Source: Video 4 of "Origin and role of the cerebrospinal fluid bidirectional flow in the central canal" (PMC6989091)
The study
The authors inject fluorescent beads into the cerebrospinal fluid (CSF) of zebrafish embryos, at about 30 hours post fertilization, and combine imaging with fluid modelling to ask what drives CSF movement in the central canal of the spinal cord and what it does.

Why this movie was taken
It tests embryos with defective cilia. Three stacked panels, labelled in the frames: two elipsa mutants (traf3ip; intraflagellar transport protein, cilia degenerate early) and, at the bottom, a kurly mutant (cfap298; protein needed for cilia motility and polarity, temperature-sensitive and partly inactivated at 28°C). The bright spots are 20 nm fluorescent beads, injected in the diencephalic/mesencephalic ventricle, inside the central canal (the bright band). Mutant embryos were allowed to twitch before imaging so that beads could enter the canal. Spinning disk microscopy, greyscale, 10 Hz, about 30 s (clock 0.0 to 29.9 s), replayed at 20 fps. Scale bar 15 µm. Orientation is not stated for this movie; in the paper's Video 1, rostral is left and ventral is down.

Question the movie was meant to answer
How do beads in the central canal move when cilia are defective, and does this differ between embryos or between places along the canal?

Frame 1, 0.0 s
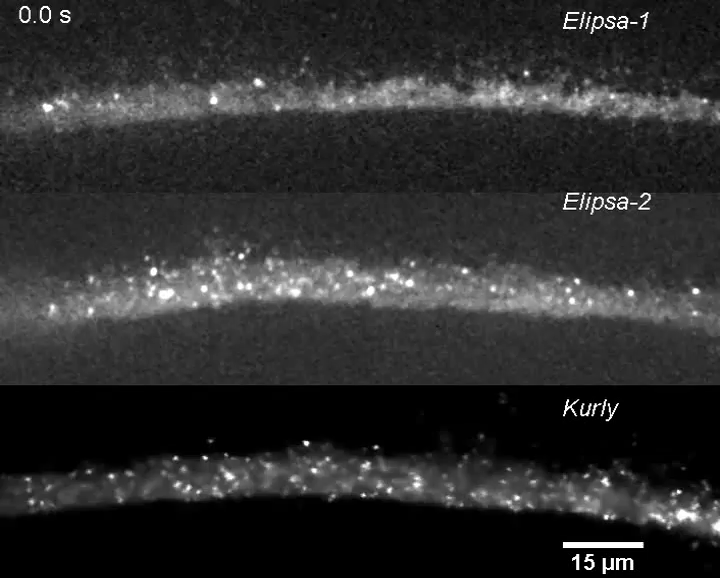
The central canal is a CSF-filled tube along the axis of the spinal cord, lined by ependymal and floor-plate cells whose cilia project into the lumen. In wild-type embryos at this age, other work shows motile cilia, concentrated ventrally and tilted caudally, driving CSF tailward along the ventral side while fluid returns headward dorsally. Muscle twitches add brief bulk displacements.

This experiment weakens the ciliary motor in two ways. In *elipsa*, loss of an intraflagellar transport protein makes cilia degenerate; in *kurly*, motility and polarity fail, perhaps incompletely because the allele is temperature-sensitive. If cilia power the steady flow, beads should lose their opposed dorsal and ventral streams and mostly jiggle by Brownian motion, with any surviving cilia stirring fluid locally.

At this moment all three canals are open and loaded: beads fill a continuous lumen roughly 6–10 µm across, so CSF carried them down from the brain ventricle, probably helped by the earlier twitching. Single 20 nm beads should diffuse micrometres within one frame interval and likely make up the haze; the crisp spots, densest in *kurly* and *elipsa-2*, are probably clusters or beads stuck to the wall. Bead presence shows past transport only, so one frame cannot reveal whether CSF is flowing now.

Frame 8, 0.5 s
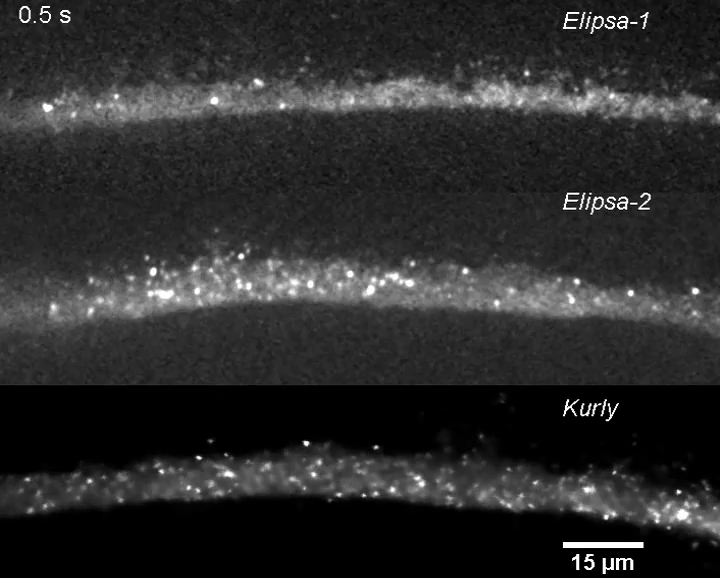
CSF in the upper, presumably dorsal, half of the *kurly* canal is probably already moving one way: of eight free beads there that shift more than 1 µm in this half second, seven go headward (assuming Video 1 orientation). One travels about 3 µm while climbing from mid-lumen toward the upper wall. A bright cluster further tailward hardly moves. Headward is the direction of the wild-type dorsal return, where beads average 2–3 µm/s in other work [PMC6143598], so *kurly* cilia may still be driving fluid. No tailward ventral stream stands out yet, and half a second is short.

Many crisp spots, especially along and beyond the upper wall of *elipsa-2* and *kurly*, hold position, so they are probably stuck to the lining. Their stillness also rules out a twitch.

In *elipsa-2*, one free bead crosses nearly 3 µm toward the opposite wall with almost no axial progress, which diffusion could explain. *Elipsa-1* shows only slight bead shifts. Neither *elipsa* canal shows common transport so far.

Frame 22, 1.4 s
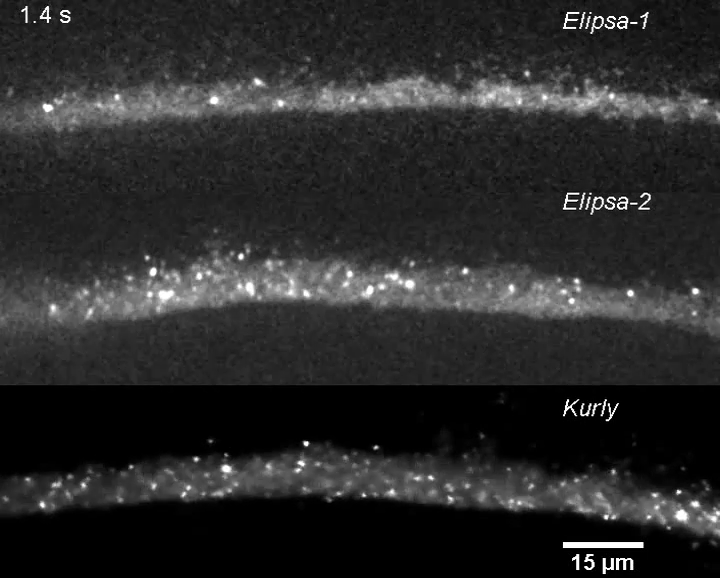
Free beads in the upper lumen of *kurly* continue to lean headward (assuming Video 1 orientation), so CSF there is probably still being driven. One travels about 4 µm and another more than 2 µm in 0.9 s; of eight that shift more than 1 µm, six go headward. The bright mid-lumen cluster stays within about 0.5 µm, so motion is uneven along the canal. Beads near the ventral wall show no tailward preference in this interval, so a closed circulation is not yet evident.

In *elipsa-2*, beads move less uniformly. One climbs nearly 3 µm toward the upper wall with almost no axial progress, while three others in the upper half go 1–4 µm headward. Steps of 2–3 µm in 0.9 s suit Brownian diffusion of particles roughly 100 nm across, such as small bead clusters, so a weak dorsal current is possible but not shown by these few beads. *Elipsa-1* changes little. Fixed wall spots in all three embryos show that no twitch interrupted the interval.

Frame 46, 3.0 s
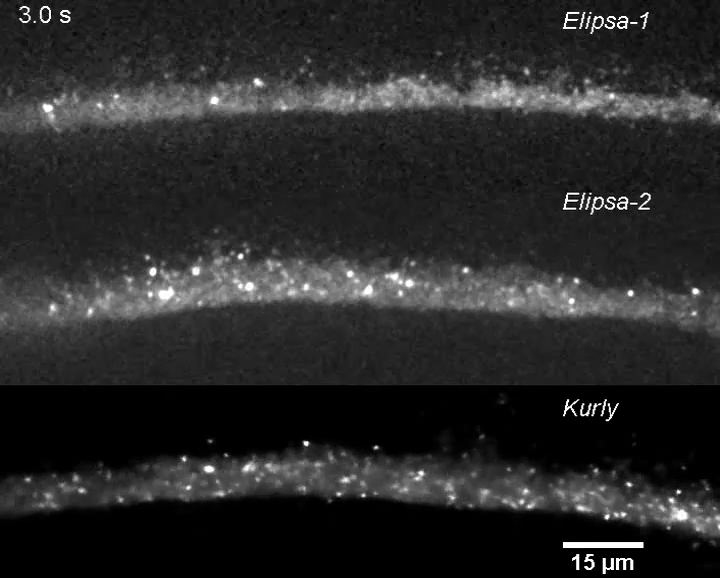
CSF in the upper half of the *kurly* canal now clearly streams headward (assuming Video 1 orientation), as the wild-type dorsal return does. Of 25 free beads there that shift more than 1 µm, 23 go headward, at about 1–2 µm/s for most and faster for a few. The bright cluster joins them after about 1.7 s, covering 3.4 µm, while wall spots stay fixed. Diffusion would scatter beads both ways, so *kurly* cilia must still be pushing fluid, or something else must drive it steadily. Close to the ventral wall, movement leans the other way, tailward, but slowly and with few long runs, as expected for the opposing stream.

In *elipsa-2*, upper-lumen beads show a weaker headward bias, about 0.5 µm/s on average, with two covering 2–3 µm. A bead near the ventral wall also goes about 4 µm headward, so no wild-type-like opposition shows there. *Elipsa-1* loses a spot, probably out of focus, without shared drift.

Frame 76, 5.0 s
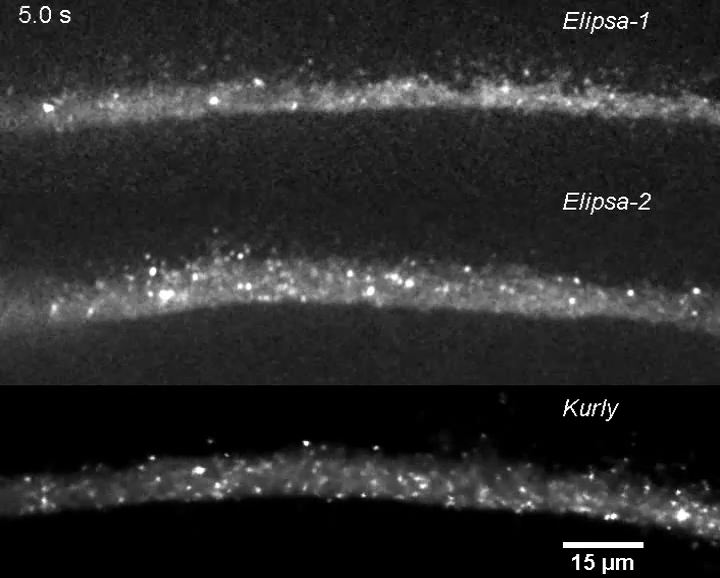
The *kurly* canal keeps its headward dorsal stream (assuming Video 1 orientation): all 17 upper-lumen beads that shift more than 1 µm go that way. A small spot near the upper wall covers about 5 µm in the first second, then slows, while the bright cluster a little lower creeps only 1–1.5 µm. Speed therefore differs between places a few micrometres apart. Near the ventral wall, movement again leans tailward, more slowly. Opposed streams of this kind are what ventrally concentrated cilia produce in wild-type canals, so some *kurly* cilia probably still beat with a common direction. Wall spots stay fixed, excluding a twitch.

In *elipsa-2*, most bright spots are stuck, but one upper-lumen bead goes about 5 µm headward in under 2 s and another drifts the same way more slowly. The upper half still has only a weak headward bias, with exceptions, so residual flow there is weak. In *elipsa-1*, a bead near the lower wall slides about 2 µm tailward and then stays, without other shared transport.

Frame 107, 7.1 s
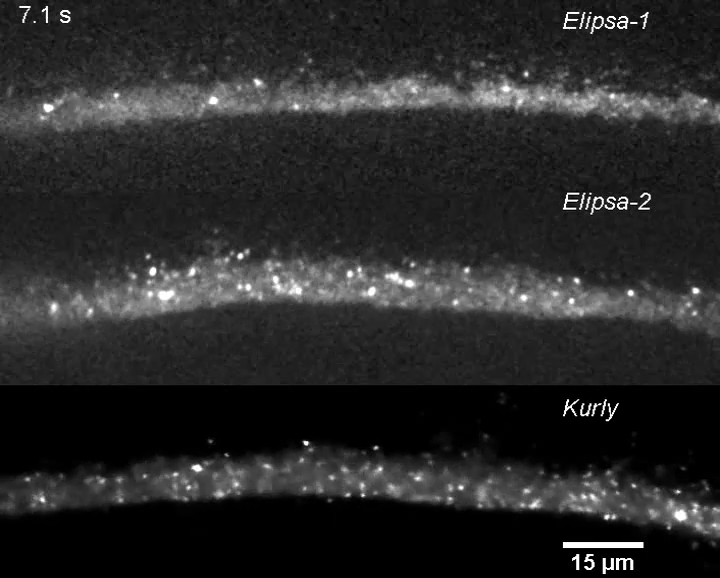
The *kurly* dorsal stream persists although the bright cluster hardly advances. The cluster slips back slightly until about 6.0 s and then returns about 1.7 µm, wandering across the lumen. Around it, 21 of 22 free upper-lumen beads that shift more than 1 µm go headward (assuming Video 1 orientation), one covering nearly 7 µm in 1.8 s. The cluster's pause is therefore local, and says little about the canal as a whole; diffusion or a slower patch of fluid could hold it. Near the ventral wall, movement leans tailward.

In *elipsa-2*, several bright beads come into view in the lower half of the lumen and hover within a micrometre or two, while upper-lumen beads keep a weak headward bias. In *elipsa-1*, a bead at the end of the canal nearest the head goes about 4 µm headward from 5.6 s without reversing, faster than most movement in that embryo; other tracers only jitter. Fixed wall spots exclude a twitch.

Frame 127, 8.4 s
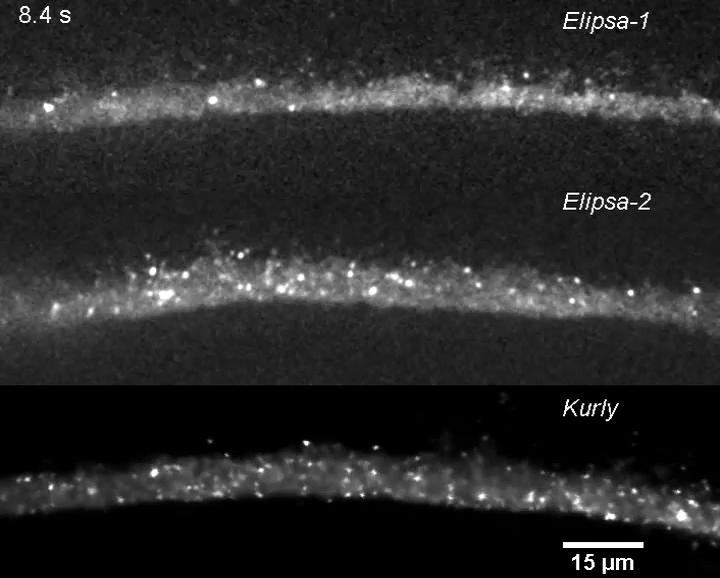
The *kurly* cluster is now carried quickly by the dorsal stream. It leaves the place where it had been wandering and travels about 8 µm headward (assuming Video 1 orientation) in 1.3 s, speeding up from roughly 2 to 7–9 µm/s as it passes high in the lumen, then starts to sink. Other beads share the direction: 11 of 12 free upper-lumen beads that shift more than 1 µm go headward. Near the ventral wall the pattern is mixed: a bead in the middle of the field goes about 4 µm tailward, but another closer to the head runs nearly 5 µm headward along the floor. Partly functional cilia probably drive the streams, with local irregularity ventrally. Wall spots stay fixed, so this is not a twitch.

In *elipsa-2*, all five upper-lumen beads that shift more than 1 µm go headward, while one near the ventral wall goes nearly 3 µm tailward. These are few, but they oppose each other as wild-type streams do. In *elipsa-1*, the bead nearest the head continues about 2 µm headward; the rest shift less than 1 µm.

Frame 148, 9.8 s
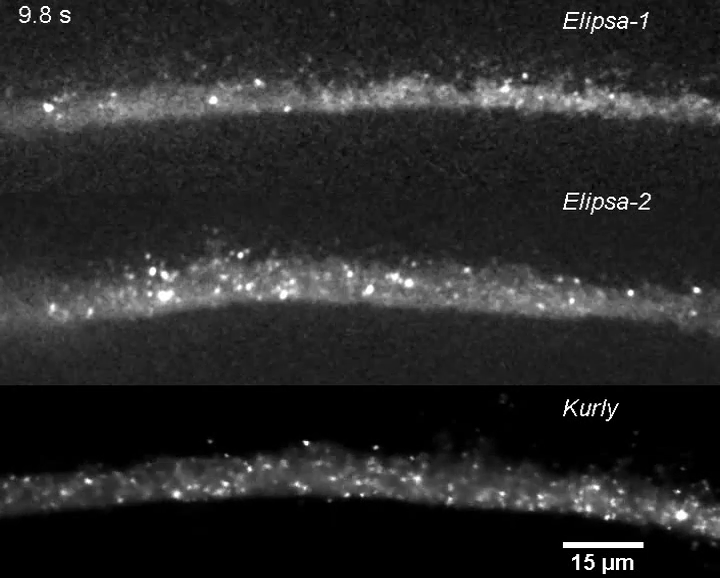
The *kurly* cluster moves from one stream into the other, showing both. It ends its headward run (assuming Video 1 orientation), sinks about 4 µm across the lumen, and near the presumably ventral wall is carried about 6 µm tailward from 9.1 to 9.8 s, at 8–9 µm/s. Meanwhile 13 of 14 free beads that shift more than 1 µm higher in the lumen go headward, and lower in the lumen another bead goes 4 µm tailward. The reversal with height is the wild-type pattern, so some *kurly* cilia probably still beat with a common direction. Fixed wall spots exclude a twitch.

In *elipsa-2*, the upper half now drifts headward more clearly: eight beads shift more than 1 µm that way and none tailward, averaging about 1 µm/s, while movement close to the ventral wall leans tailward. Many bright spots hold still, but these are probably stuck. *Elipsa-1* shows only 1–2 µm of movement near the lower wall and no shared drift.

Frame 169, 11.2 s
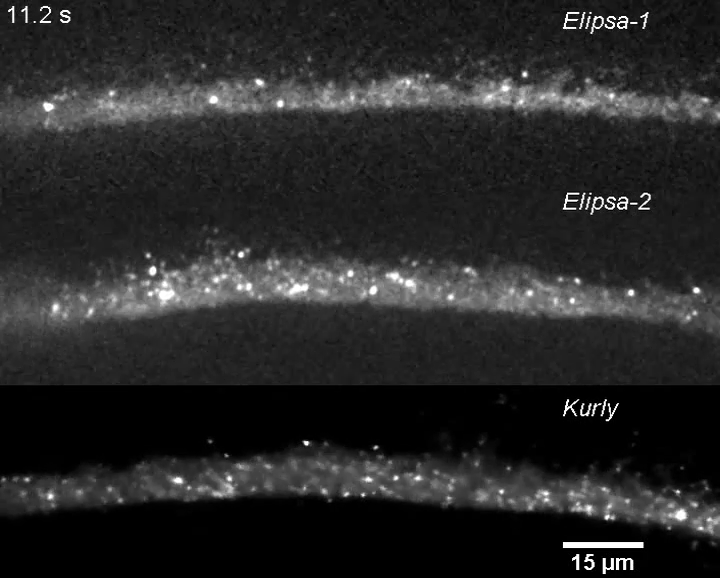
The *kurly* streams continue, with local irregularity near the floor. The cluster's tailward run fades near the presumably ventral wall within half a second. It then goes about 3 µm headward (assuming Video 1 orientation) by 10.9 s while climbing toward mid-lumen, and turns tailward again. Its path is erratic, perhaps because it sits near the boundary between the streams and diffuses across it. The surrounding fluid is steadier: 11 of 12 upper-lumen beads that shift more than 1 µm go headward, and another bead near the floor goes nearly 3 µm tailward. Wall spots stay fixed, excluding a twitch.

In *elipsa-2*, four upper-lumen beads shift more than 1 µm headward and none tailward, while movement near the ventral wall leans tailward; a small group of beads merges and separates within about 2 µm. In *elipsa-1*, a bead near the lower wall hops about 1.6 µm around 10.0–10.3 s and stops, and one at the end nearest the head drifts about 2.5 µm headward. Away from that end, *elipsa-1* has no common drift.

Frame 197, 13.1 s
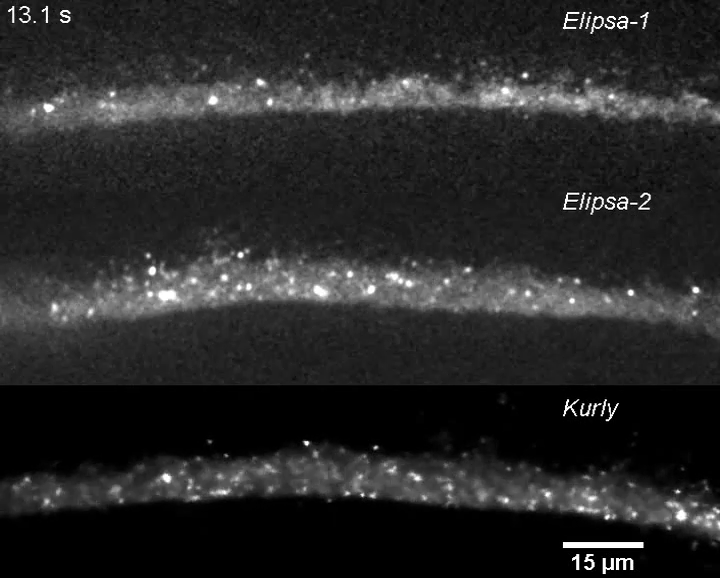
The *kurly* cluster again changes direction with its height in the lumen. It darts about 4 µm tailward (assuming Video 1 orientation) while sinking, pauses near the presumably ventral wall until 11.8 s, then climbs past mid-lumen and is carried 5–6 µm headward by 13.1 s, at up to 5 µm/s. Its two crossings near mid-lumen run in opposite directions because it heads down into the tailward layer and then up into the headward one; a steady profile that reverses a few micrometres above the floor would do this. All eight upper-lumen beads that shift more than 1 µm go headward. Close to the ventral wall other beads go both ways, so the lower stream is patchy. Fixed wall spots exclude a twitch.

In *elipsa-2*, six of seven such upper-lumen beads go headward, while a close group in the lower lumen probably drifts about 4 µm tailward as it gathers into one spot. In *elipsa-1*, a bead near the lower wall and one nearest the head each move about 2 µm headward; the rest of the canal stays without shared transport.

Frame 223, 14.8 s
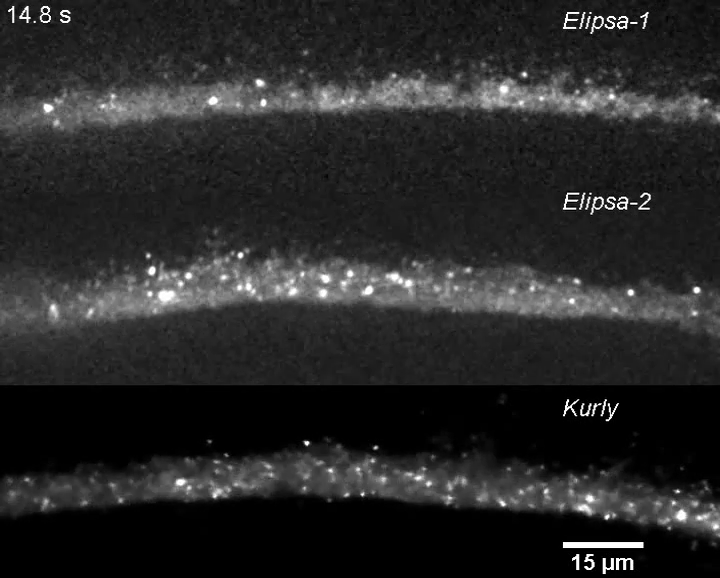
The *kurly* cluster passes from the dorsal stream to the ventral one a second time. It continues about 2.5 µm headward (assuming Video 1 orientation) until about 13.6 s, sinks, dims briefly near the floor, and is then carried about 5 µm tailward by 14.8 s, rising slightly. It can be followed throughout, so the bright mid-lumen spot at the end is very probably the same cluster. Above it the headward stream is strong: all 18 upper-lumen beads that shift more than 1 µm go that way, one covering nearly 6 µm. Other beads near the ventral wall do not share a clear direction. Wall spots stay fixed, so tissue is not shifting.

In *elipsa-2*, eight of nine upper-lumen beads that shift more than 1 µm go headward, averaging close to 1 µm/s. The beads that had gathered in the lower lumen stretch across the canal by 13.7 s and resolve into two spots about 3 µm apart, so they were not a lasting aggregate. *Elipsa-1*'s free bead near the lower wall holds, then hops 1–2 µm headward after 14.5 s.

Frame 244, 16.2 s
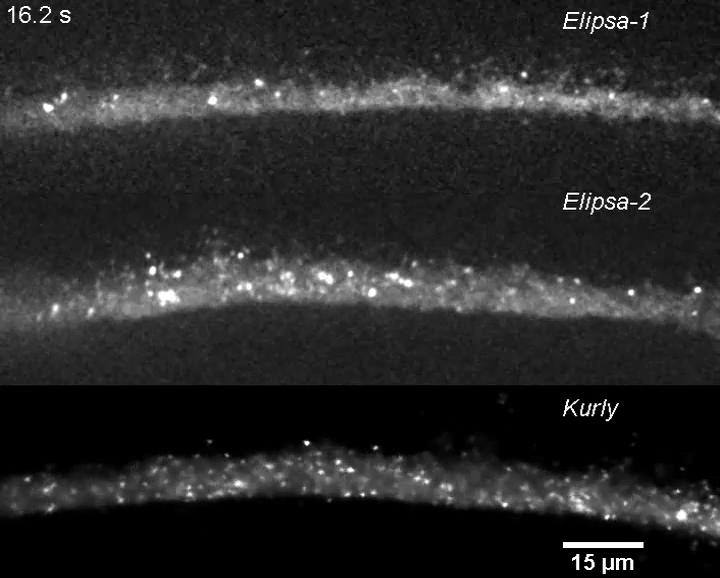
The ventral side of *kurly* carries the bright cluster quickly tailward (assuming Video 1 orientation), while the dorsal side flows the other way. The cluster runs about 10 µm by 15.9 s, dipping close to the presumably ventral wall, then slows. At the same time 18 of 19 upper-lumen beads that shift more than 1 µm go headward, one covering more than 6 µm. The two directions at different heights together make diffusion of one conspicuous cluster an insufficient explanation; residual, partly coordinated ciliary beating fits better. The lower stream is not uniform, because another bead close to the floor goes nearly 5 µm headward. Fixed wall spots exclude a twitch.

In *elipsa-2*, the two beads that had separated come back together as the lower climbs about 3 µm across the lumen. All five upper-lumen beads that shift more than 1 µm go headward, so a weak dorsal drift continues. In *elipsa-1*, the free bead near the lower wall probably hops 2–3 µm tailward late in the interval, with no shared drift.

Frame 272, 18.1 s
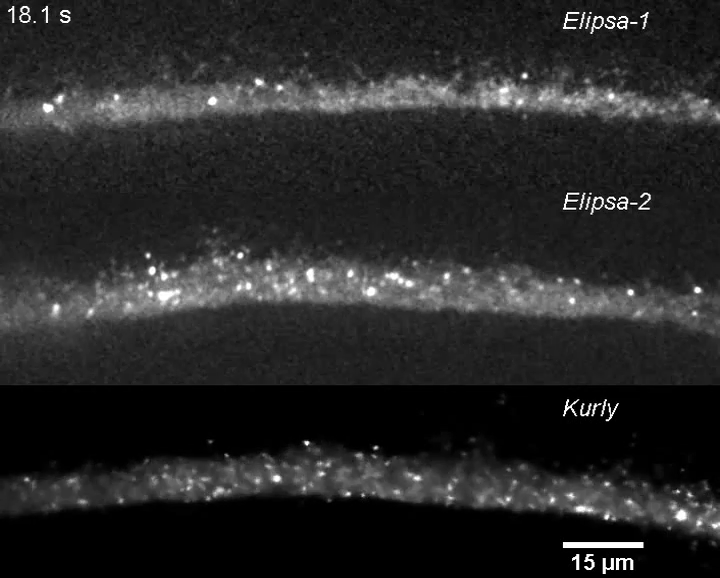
The *kurly* canal keeps its opposed movement, although the cluster's own path is jerky. Low in the lumen the cluster gains about 7 µm tailward (assuming Video 1 orientation) in starts and stops, slipping back about 2 µm around 17.0 s before darting on near the ventral wall, then climbing to mid-lumen. Above it, 22 of 24 upper-lumen beads that shift more than 1 µm go headward, and movement near the floor leans tailward overall. The reversals may come from diffusion between layers or from uneven beating, but they do not interrupt the streams. Wall spots stay fixed, excluding a twitch.

In *elipsa-2*, the dorsal drift is easier to see: one bead covers more than 6 µm headward in under 2 s, and all eight upper-lumen beads that shift more than 1 µm go that way, averaging about 1 µm/s. The rejoined bead pair goes with them by 2–3 µm while bright, probably stuck spots hold. Near the floor, beads go both ways. In *elipsa-1*, a bead probably climbs 1–2 µm toward the upper wall, then stays there, without flow.

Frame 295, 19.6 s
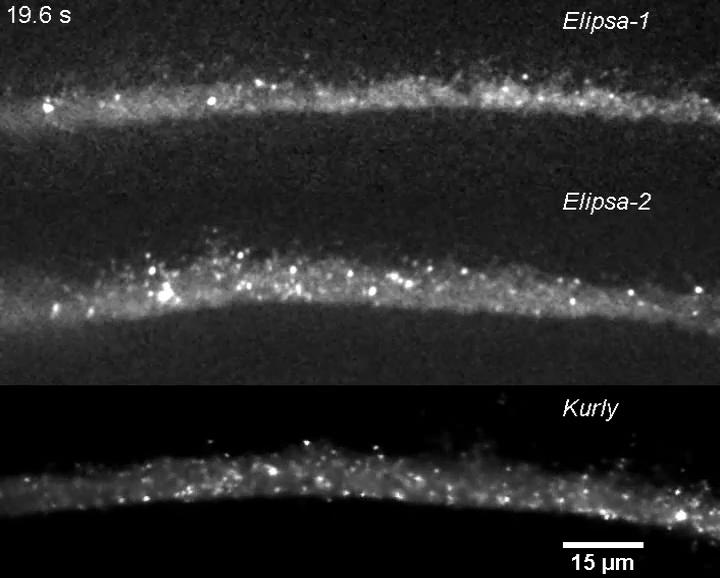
The *kurly* streams show their clearest opposition so far, although the bright cluster is nearly still. The cluster sits in mid-lumen, close to the height where the direction reverses, so it moves less than 1 µm headward (assuming Video 1 orientation) as it climbs about 1 µm. Above it, 18 of 19 free beads that shift more than 1 µm go headward at about 2 µm/s. Near the ventral wall, 10 of 11 go tailward. A still particle between two opposed layers is what bidirectional flow predicts, so its pause does not mean the push has stopped. Fixed wall spots show no twitch.

In *elipsa-2*, the most mobile bead, probably one of the loose pair, moves about 3.5 µm headward in the upper lumen, and three others there go 2–4 µm the same way. A few beads near the ventral wall go tailward. This shared direction fits a weak residual circulation better than diffusion. In *elipsa-1*, a bead nearest the head drifts about 2.4 µm headward; elsewhere only single small shifts occur.

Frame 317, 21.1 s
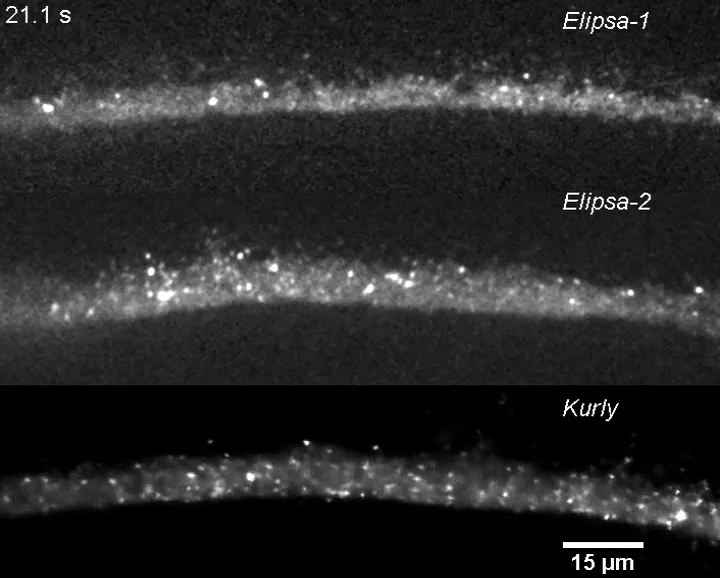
The *kurly* cluster rises out of the boundary layer and is taken up by the dorsal stream. It eases headward (assuming Video 1 orientation) at roughly 1–2 µm/s until about 20.6 s, then speeds up to about 5 µm/s, covering 4 µm in all. Other upper-lumen beads share the direction, 14 of 15 going headward, while near the ventral wall one bead goes about 4 µm tailward and the overall lean there is tailward. Bidirectional flow driven by remaining cilia fits this better than intermittent stirring. Fixed wall spots exclude a twitch.

In *elipsa-2*, the upper-lumen bead continues headward by another 3–4 µm, making about 7 µm in 3 s, and two more beads further along each cover about 3.5 µm the same way. Movement close to the ventral wall leans tailward, slowly. A weak residual circulation is therefore likely, though most bright spots, probably stuck, hold. In *elipsa-1*, a bead near the upper wall moves about 2 µm inward and headward, and the one nearest the head drifts 2 µm headward; the rest barely move.

